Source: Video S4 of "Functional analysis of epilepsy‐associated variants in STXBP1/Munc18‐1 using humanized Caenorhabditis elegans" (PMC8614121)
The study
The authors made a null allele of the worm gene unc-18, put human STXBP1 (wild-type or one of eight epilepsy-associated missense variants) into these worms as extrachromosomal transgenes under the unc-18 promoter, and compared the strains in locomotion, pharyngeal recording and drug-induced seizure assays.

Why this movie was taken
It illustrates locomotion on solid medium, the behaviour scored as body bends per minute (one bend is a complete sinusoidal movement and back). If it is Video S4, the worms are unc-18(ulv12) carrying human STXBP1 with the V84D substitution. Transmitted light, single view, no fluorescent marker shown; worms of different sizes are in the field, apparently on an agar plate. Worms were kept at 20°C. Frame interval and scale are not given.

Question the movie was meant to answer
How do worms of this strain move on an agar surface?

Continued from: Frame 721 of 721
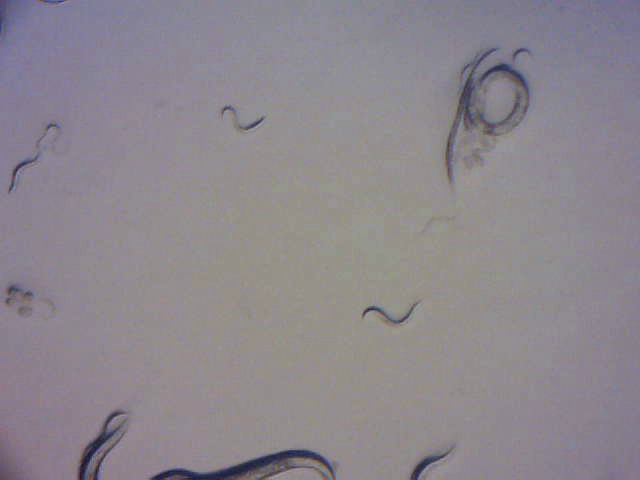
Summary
Crawling in these worms depends on alternating transmitter release onto muscle on the two sides of the body. Known work places UNC-18, here possibly replaced by human STXBP1, in that release step. The first adult crossed the field as bends made behind its head travelled tailward (frames 1–407). Its head alternated sides throughout, one full cycle about every 42 frames; its two longest swings came at 311–371. Its bends often slid backward over the agar, so regular waves gave uneven travel, about a fifth of a body length per cycle. The slimmer worm cycled more slowly, about every 68 frames, and alternated crawling with sharp turns, including a U at 407. A third large worm, in view by 407, advanced steadily from the start, with a cycle of about 45 frames but roughly 0.3 body lengths per cycle, and was leaving at 721 as a separate large worm came in beside it. The looped worm coiled its probable head round the inside of its own loop (215–287), pushed it across its neighbour (287–407), then withdrew it (583–721), probably by backing up. Larvae kept reversing their bends. No frame interval was given, so only frame numbers can be used.

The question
The movie answers this partly. The worms move by coordinated sinusoidal crawling, with propagating waves, head swings and turns, and no general paralysis. Frames 1–215 show the adult's forward travel, 365–407 the slimmer worm's turn, and 485–641 the third worm's sustained cycles. Travel is uneven: slip recurs, and some head swings or posture changes move the tail little, as in 187–215 and 365–407. Bends can be counted per frame, but bends per minute cannot be calculated without a frame interval. Nor can the movie show whether movement is impaired, because the strain is uncertain and no labelled control is available. Among the paper's other movies, all unlabelled here, one shows a worm that stays coiled in a figure of eight and another shows worms crawling much as these do. Coordinated crawling would fit wild type, wild-type rescue or a partly functional variant.

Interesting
1. The adult and the third worm bend at nearly the same rate (about 42 and 45 frames per cycle), yet the third gains about one and a half times as much of its length per cycle. A count of body bends would score them almost alike, so it misses thrust. The difference lies in how much of each wave is lost to slip. Age, girth, surface wetness or uneven muscle drive could cause it, and slip also varies within a cycle (545–587), so it does not point to the surface or the synapse. Confidence in slip is high, in cause low. Wave speed and travel could be compared on dry and wet agar, with calcium imaging of body-wall muscle.

2. Large worms meet larvae without reversing: the adult crosses one (215–287), and the third worm swings aside (583–673). In worms generally, touch to the nose can trigger a reversal (PMC2729924). Soft contact may be too weak to do so here, or touch responses may be reduced. The few encounters make confidence low. Controlled nose touch across strains would test this.

3. The looped worm stays in place while other large worms travel. It coils, pushes out and probably backs up, so it is not paralysed. It may be held against its neighbour, but no break in the agar is visible, and a coiling defect from mosaic loss of the transgene is an alternative. Confidence in either is low. Moving it to fresh agar and checking for the transgene, by a marker or single-worm genotyping, would separate these.

